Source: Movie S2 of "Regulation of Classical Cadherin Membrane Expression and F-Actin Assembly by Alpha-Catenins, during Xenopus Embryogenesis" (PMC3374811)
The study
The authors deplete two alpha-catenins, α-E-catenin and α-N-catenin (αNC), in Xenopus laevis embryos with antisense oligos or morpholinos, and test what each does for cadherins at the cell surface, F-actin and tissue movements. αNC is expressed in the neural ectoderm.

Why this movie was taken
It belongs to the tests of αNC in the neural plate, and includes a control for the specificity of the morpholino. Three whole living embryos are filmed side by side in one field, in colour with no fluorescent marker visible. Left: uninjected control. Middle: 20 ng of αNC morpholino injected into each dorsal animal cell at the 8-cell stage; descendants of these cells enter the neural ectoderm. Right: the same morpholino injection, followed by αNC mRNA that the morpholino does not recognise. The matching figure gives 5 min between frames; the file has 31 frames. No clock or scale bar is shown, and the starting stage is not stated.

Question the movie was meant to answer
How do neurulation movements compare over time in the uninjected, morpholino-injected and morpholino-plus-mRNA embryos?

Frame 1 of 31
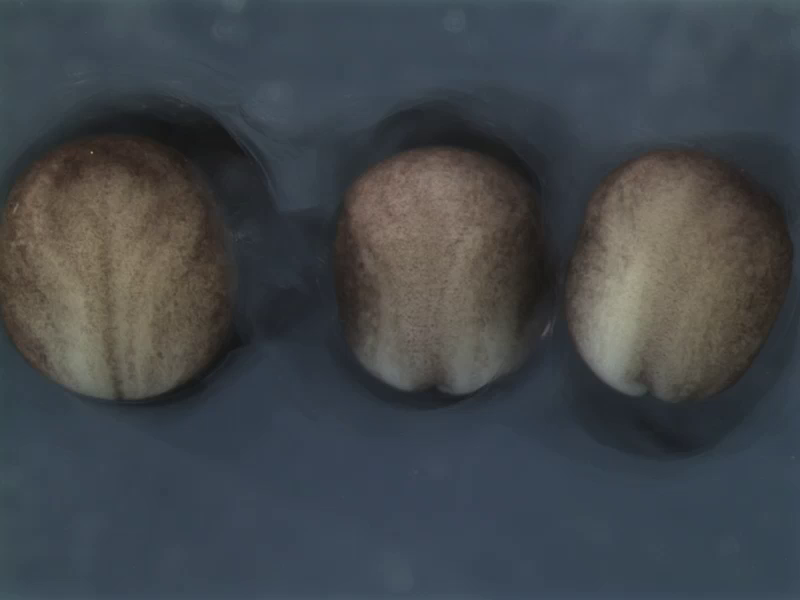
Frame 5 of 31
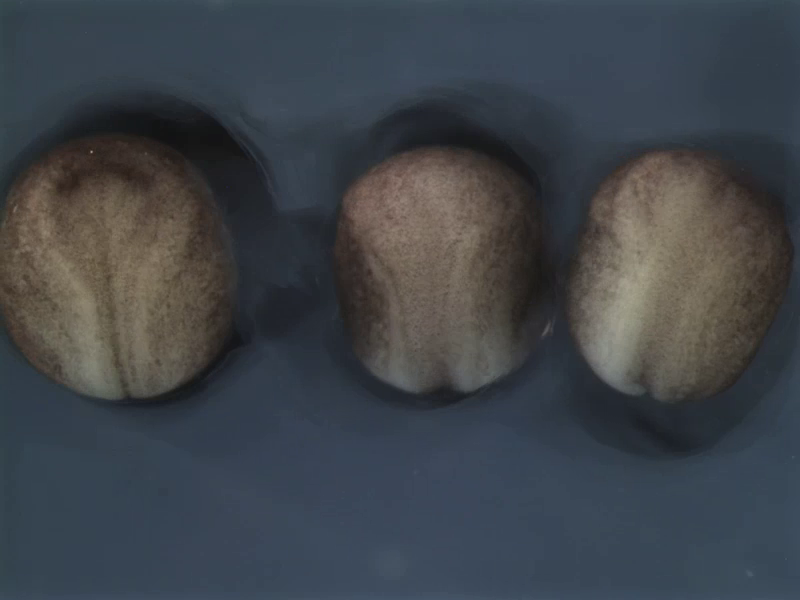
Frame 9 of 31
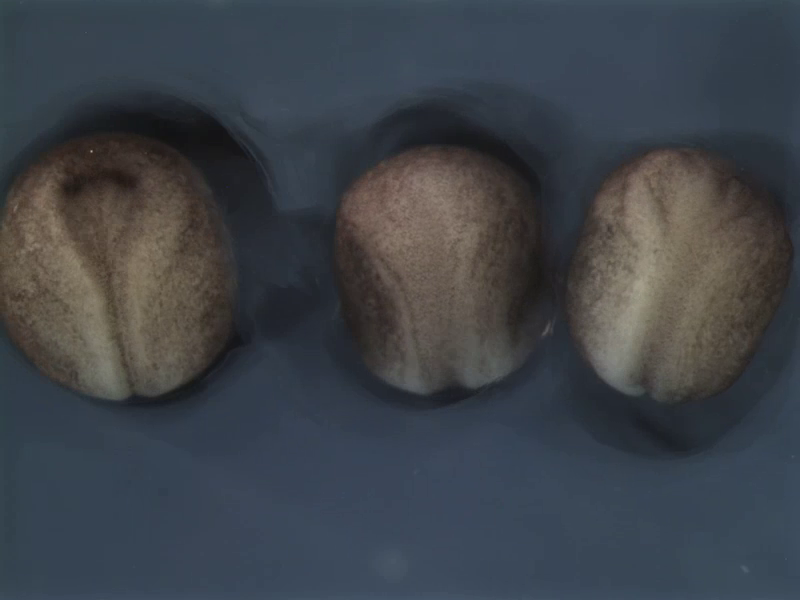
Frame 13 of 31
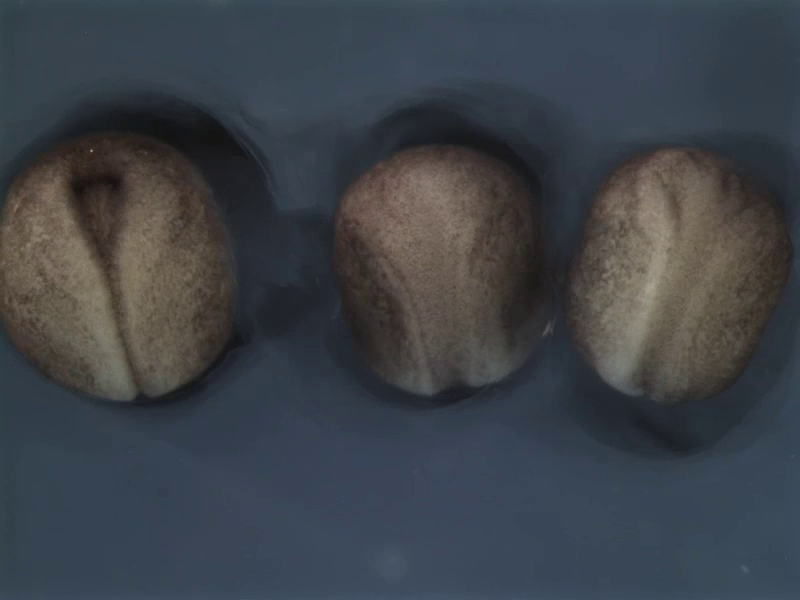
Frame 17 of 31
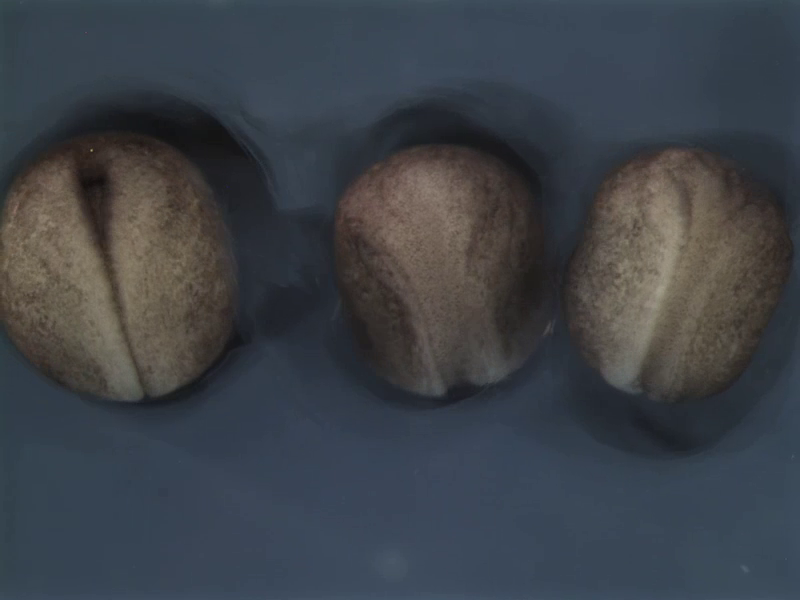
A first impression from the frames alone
The morphant brings its trunk together without first forming the anterior pigmented hinge, so the normal order of events is broken. Seen: the uninjected embryo gathers a dark anterior crescent while its trunk is still closing (frames 5-9). The morphant narrows its trunk throughout and nearly brings its posterior ridges together (frames 25-31), yet it shows no such crescent and its head plate stays broad. A simply slow embryo should pass through the control's sequence in order, and this one does not. Established: Xenopus convergent extension and apical constriction are separable, and N-cadherin is needed for apical constriction. Inference: αNC may matter mainly where bending depends on sheet-wide apical tension. Alternatives are more residual α-catenin in the trunk, or traction from less depleted mesoderm.

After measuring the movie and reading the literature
Morphant neural plate narrows without shrinking its surface
In the one frog embryo filmed without alpha-N-catenin, the neural plate narrows and lengthens but for about 80 minutes hardly shrinks its surface, whereas the one normal embryo's plate halves in 40; whether this is a failure or only lateness cannot be settled from this movie.

First the limits: one embryo per condition, no stage-matched younger control, no resolved cells, and no other movie that can test the claim. Everything below is one morphant against one control.

The first reader saw the αNC morphant bring its trunk together without the dark anterior crescent of the uninjected embryo, and concluded that the order of events is broken. The visible part is mostly right; the order argument is not.

The morphant trunk narrows from 87 to 29 px, but the head narrows too, from 153 to 87 px. The ratio of head to trunk width rises along overlapping paths in both embryos, reaching 2.9 at morphant frame 31 and control frame 9. The normal trunk is ahead of its head as well. By width the morphant's last frame resembles control frames 4-7, so delay cannot be dismissed.

The crescent is a weak marker here. The morphant's anterior margin lies near the horizon until about frame 22, after which a diffuse brown band enters view, and dark lines form along its lateral head-plate edges. The rescued embryo brings its folds together without a discrete crescent either. At matched width, though, the control's arc is sharp and the morphant's is not.

What separates these embryos is area. The uninjected head plate keeps 0.50 of its area at frame 9 and 0.24 at frame 13. The morphant head keeps 0.98 and, at frame 17, 0.97, while its upper trunk narrows to 0.69 and lengthens to 1.41 by frame 21 at nearly constant area. 

Several measurements go the other way. The morphant's lower trunk loses some area early (0.89 by frame 17), and the rescued trunk ends at 0.57 against 0.60, so only head and mid-plate show rescue. After about frame 20 the morphant plate loses area in head and trunk, to 0.62-0.68, at about a quarter of control rate; nearby epidermis also falls to 0.70, so this may be partly geometric.

The best explanation is weak apical constriction with convergent extension retained (about 55%); delay alone is about 35%. The cause is inferred, not seen. The paper supports it with enlarged apices, lost N-cadherin and failure to invaginate, and prints this trio's first and last frames, but plots no time course. The nearest opened paper describes the same division in Shroom3 morphants (PMC9340557); N-cadherin's need in apical constriction is stated in PMC9010020. What remains new is a tissue-area time course in one αNC morphant: a new case of a known kind.

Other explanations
(1) Simple delay, the whole sequence running late: about 35% as sole cause, and likely a contributor. For: head/trunk path overlaps the control's; morphant frame 31 matches control frames 4-7 in width; the control's own earlier convergent-extension phase was never filmed; area loss starts late and in both regions; an anterior band and lateral lines appear at the end. Against: at matched width the control has a sharp arc and the morphant does not; late area loss is about a quarter of control rate; 5 of 5 Fig. 7A morphants remain open beside closed siblings, and the paper calls αNC loss failure and only αE-catenin loss delay.
(2) View and shading: about 50% that it explains much of the missing crescent, under 10% for the missing early area loss. For: anterior margin near the horizon until frame 22; the axis turns about 30 degrees in-plane; the rescue embryo shows no discrete crescent although its folds converge. Against for area: ellipsoid correction with jitter leaves it unchanged. Late morphant area loss is exposed to this rival.
(3) More residual α-catenin in trunk: about 10%. Lineage label fills head and trunk plate (Fig. 7B, C); label is not protein, and αE-catenin is expressed in neural ectoderm (Fig. 4).
(4) Traction from mesoderm lacking morpholino: may contribute, about 30%, untestable here.
(2) to (4) can act together with (1) or the main reading, so the figures do not sum to 100.

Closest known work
Nearest, PMC9340557 (passages opened): Xenopus neural tube closure has a first, posterior convergent-extension stage and a second apical-constriction stage that starts synchronously along the plate; posterior closes before anterior; Shroom3 morphants keep the first stage, fail the second, and prolong intercalation, which moderates the posterior defect. Same: narrowing and lengthening without area loss. Differs: Shroom3 rather than αNC; cells resolved there, not here. Left as new: only the tissue-area time course in one αNC morphant.
PMC9010020 (passages opened): region-specific roles for Shroom3 and N-cadherin; states N-cadherin is essential for apical constriction (citing Nandadasa 2009, Morita 2010) and that anterior constriction is gradual, posterior late and rapid. Differs: Shroom3 crispants, no αNC.
Nandadasa 2009 and Morita 2010 (N-cadherin depletion): not found in the open collection, not opened; either may already show this for N-cadherin.
PMC3839891 (Lulu), PMC12448316 (Mrtfa), abstracts only; PMC7089943 (α-catulin, mouse), abstract only: impaired apical constriction in the neural plate or tube.

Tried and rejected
Global head darkness percentile: dominated by limb shading, does not isolate the crescent; replaced by an anterior profile. Projected area in the lower morphant trunk at the end (0.34-0.36 at frame 31) rejected: the patch reaches the embryo's edge. Control head tracking after frame 13 rejected: tissue enters the groove and forward-backward error rises to 15 px. Left-side morphant epidermis rejected as area control (at limb, wide spread). Uninjected and rescue epidermis end at 0.93 and 1.06, so the method does not by itself create area loss there, but the morphant's right-side epidermis does fall, to 0.70. 'Broken order' rejected on the overlapping width paths; head-only defect rejected on area.

